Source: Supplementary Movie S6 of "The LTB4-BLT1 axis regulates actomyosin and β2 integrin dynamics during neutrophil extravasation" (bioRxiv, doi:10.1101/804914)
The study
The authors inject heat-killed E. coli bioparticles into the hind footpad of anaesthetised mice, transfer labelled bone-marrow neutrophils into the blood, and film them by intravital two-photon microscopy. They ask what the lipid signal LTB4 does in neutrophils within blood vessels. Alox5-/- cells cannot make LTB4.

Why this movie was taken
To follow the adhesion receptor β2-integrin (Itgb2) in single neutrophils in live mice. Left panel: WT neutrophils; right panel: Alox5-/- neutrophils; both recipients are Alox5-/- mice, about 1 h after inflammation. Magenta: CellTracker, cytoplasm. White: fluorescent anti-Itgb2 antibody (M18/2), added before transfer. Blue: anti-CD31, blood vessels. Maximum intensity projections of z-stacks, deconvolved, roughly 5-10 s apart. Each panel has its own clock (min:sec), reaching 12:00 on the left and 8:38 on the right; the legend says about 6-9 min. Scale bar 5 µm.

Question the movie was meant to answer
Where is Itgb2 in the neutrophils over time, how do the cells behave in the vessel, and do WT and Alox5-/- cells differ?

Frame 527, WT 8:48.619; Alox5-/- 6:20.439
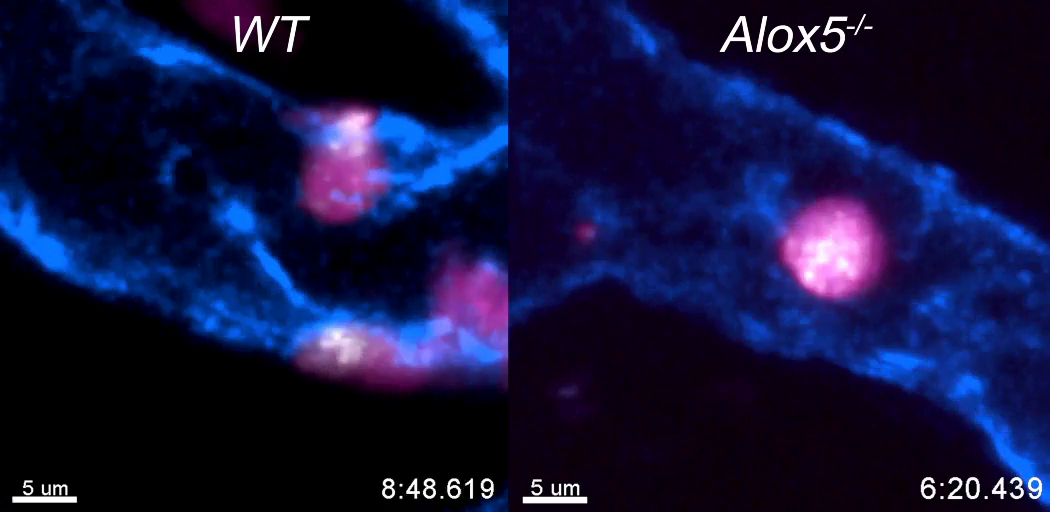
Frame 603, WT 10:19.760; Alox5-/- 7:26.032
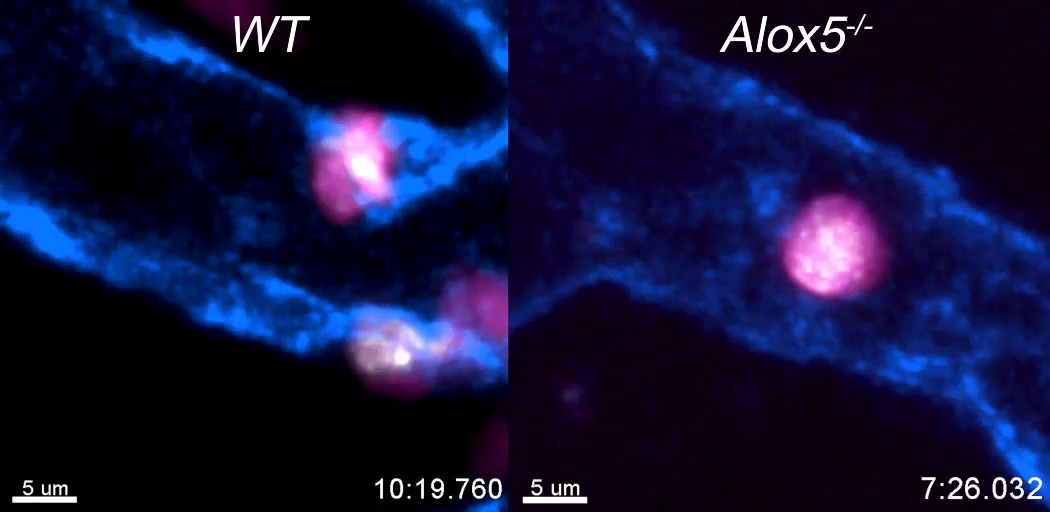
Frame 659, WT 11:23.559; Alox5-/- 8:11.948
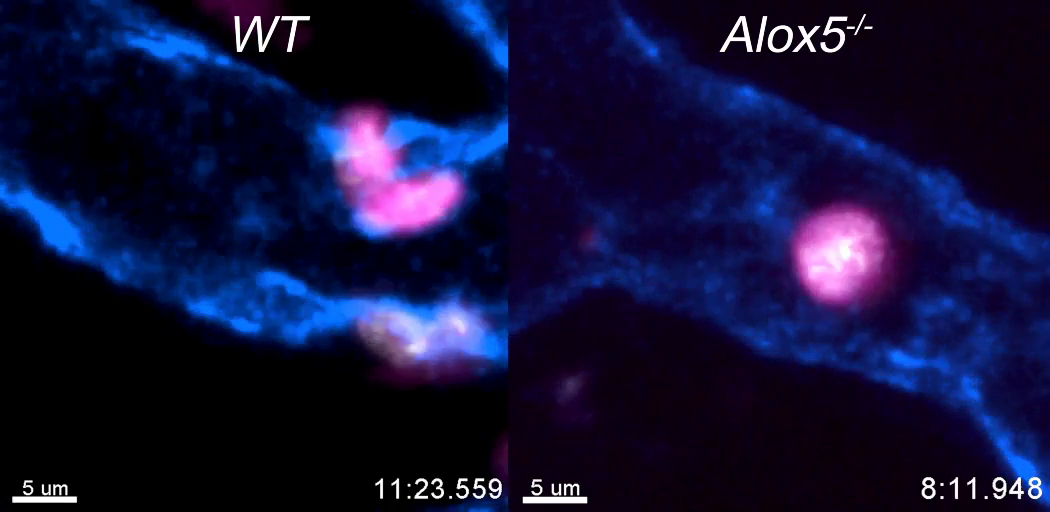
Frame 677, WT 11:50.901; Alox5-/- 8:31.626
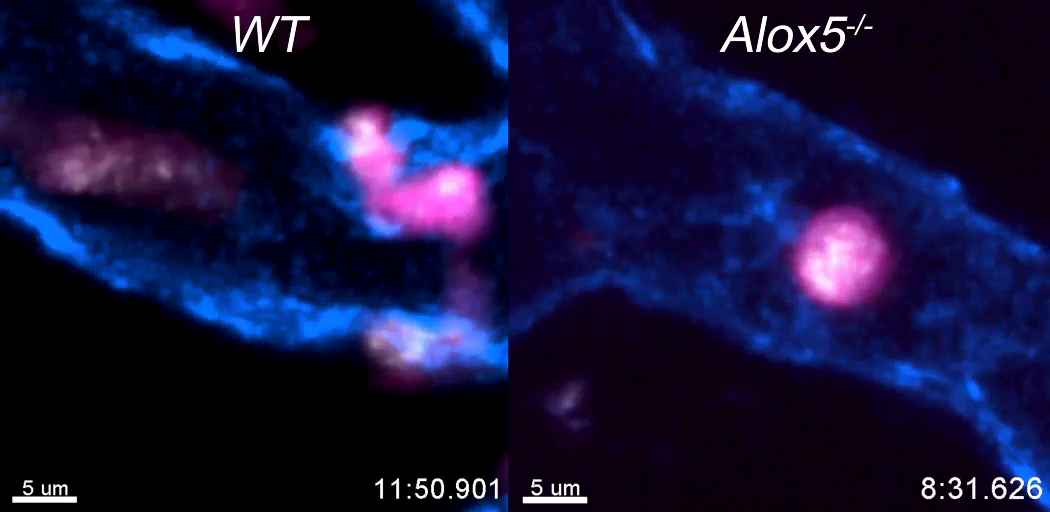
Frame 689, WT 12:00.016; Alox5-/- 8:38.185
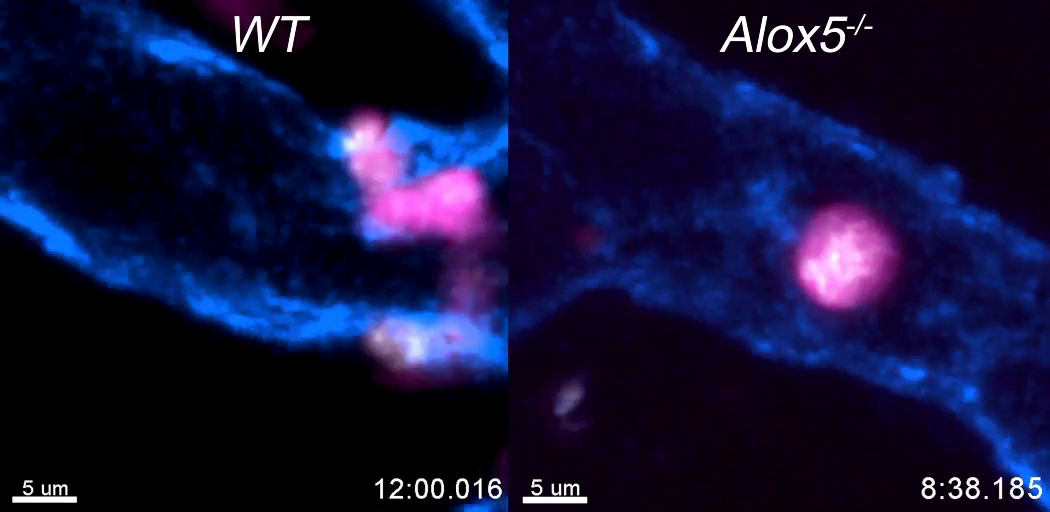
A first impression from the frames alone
A bright Itgb2-rich neutrophil emerges toward the lumen beside a dimmer cell: possible re-entry. Seen: after minutes with only a dim round luminal body and an Itgb2 cap at the wall, a much brighter body is present at the wall by 9:52, extends lumenward by 10:19 and sends a lobe along the fold by 11:23-12:00. No incoming cell is seen in the sampled luminal frames just before. Established knowledge: neutrophils can re-enter vessels, and LTB4 has been linked to this elsewhere (PMC4504024, cited in the notes). Inference: re-entry, or arrival from behind the wall's curve. It matters because LTB4 made by WT cells is the variable under study.

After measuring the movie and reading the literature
Apparent vessel re-entry is probably a flattened exit
In one event, a white blood cell that seems to climb back into a blood vessel is more likely one cell squeezing out through the wall and crawling along the outside, which a flattened image makes look as if it were inside.

In one event in one vessel of this movie, a transferred wild-type neutrophil seems to push from the wall into the lumen next to a dimmer cell. The first reader asked whether it was re-entering the blood. The decisive test, original optical slices with CellTracker in cross-section, cannot be run here.

The bright body is real. Across about 80 native time points it grows smoothly from an Itgb2-rich cap that had sat at the wall for minutes, and its lobe advances about 7.7 um in 118 s. No cell is seen arriving with flow in the minute before.

The dimmer "neighbour" does not stay. As the bright part grows, the dim round body shrinks, and its left-hand place falls from a red value of about 135 to 2. The simplest reading is one cell passing through the wall, with the round body as its rear and the cap as its front. The measurement is not clean: the group also shifts right, so the dim body could partly have slid behind the bright one, and the summed signal doubles. A second cell therefore remains a serious rival, at about 20%.

Why would an exiting cell move toward the lumen? The movie flattens a stack of 8-10 slices 2 um apart, so a cell that leaves and then crawls over or under the vessel is drawn on the lumen. The paper's Fig. 3D shows the same cell, flipped vertically. At 7:17 the authors mark the cap as the protruding front and the round body as the back. At 11:51, when the movie's lobe is large (frame 677), the thinner view shows only a neck straddling the wall, with neither lobe nor round body in the lumen. The lobe is at another depth, and the cross-section marks the front as displaced in depth. That it is outside the endothelium is inference.

True re-entry, shown with LTB4 in cremaster (PMC4504024), is not excluded but has little support (~7%): no equally bright cell is seen outside the wall first.

The paper already reports this cell as leaving the vessel, without describing the lobe. The nearest other work is on exit hotspots (PMC6456621, PMC8437435). The late lobe lies on almost the same footprint as an early one (IoU 0.88), but only one of the two is seen to emerge, so repeated use of one exit is only a possibility. What remains is a caution: movement toward the lumen in a flattened movie does not show re-entry.

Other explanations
1. A second neutrophil comes into the displayed volume along z at the same gap, while the first exits or slides behind it (~20%). For: sharp brightening, doubled summed R, group left edge moving right. Against: continuous growth from the existing cap; no round body in the lumen in the thin 11:51 view. A bright cell cannot hide behind a dimmer one in a maximum projection, so it would have to start outside the stack.
2. True reverse transmigration into the lumen (~7%). For: motion toward the lumen in xy; a faint flange on the outer side (mean R ~23-41, frames 527-579) drops to 6 at 587; LTB4 drives such events elsewhere (PMC4504024). Against: no comparably bright cell outside the wall beforehand; no lobe in the lumen in the thin view, though one plane cannot exclude other planes.
3. Arrival with flow (~2%). No incoming cell seen in frames 505-571; growth is gradual.
4. Display or drift artefact (~1%). No splice within the sequence; CD31 changes smoothly. By eye only, other cells do not brighten together.

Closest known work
- Nearest: source preprint 10.1101/804914 (opened). Same cell and times, described as outward extravasation. Left as new: only that the movie's projection can mislead a viewer into seeing re-entry.
- PMC6456621 (opened, passages): successive neutrophils leave by the same hotspots (defined there by at least three cells) and stay beneath the endothelium, often >20 min. Here at most two cells at one site, and only one crossing seen.
- PMC4504024 (opened, passages): LTB4-elastase axis drives reverse transmigration in mouse cremaster, with luminal and cross-sectional views. Depth is resolved there and not in this movie.
- PMC8437435 (opened, passages): neutrophils cross beneath CD31-positive junctional protrusions and followers use the same exit; mostly in vitro.
- PMC9672103 and PMC10431918 (title and abstract opening only): abluminal crawling and hotspots; uropod detachment.

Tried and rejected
- Counting cells from summed CellTracker: signal doubles, but projection and clipping do not conserve it. Kept as evidence for the two-cell rival.
- Placing the bright body relative to CD31 by unmixing: the hole in CD31 under it is expected from blue saturation.
- Return of the stack to its early depth as the cause of the late L-shape: late CD31 resembles early (r ~0.83-0.84) no more than middle (~0.84-0.86). This does not exclude a smaller z-drift.
- Arrival with flow: not seen in frames 505-571.
- Outer flange as proof of an extravascular cell pulled in: too dim; equally a protrusion of the exiting cell.

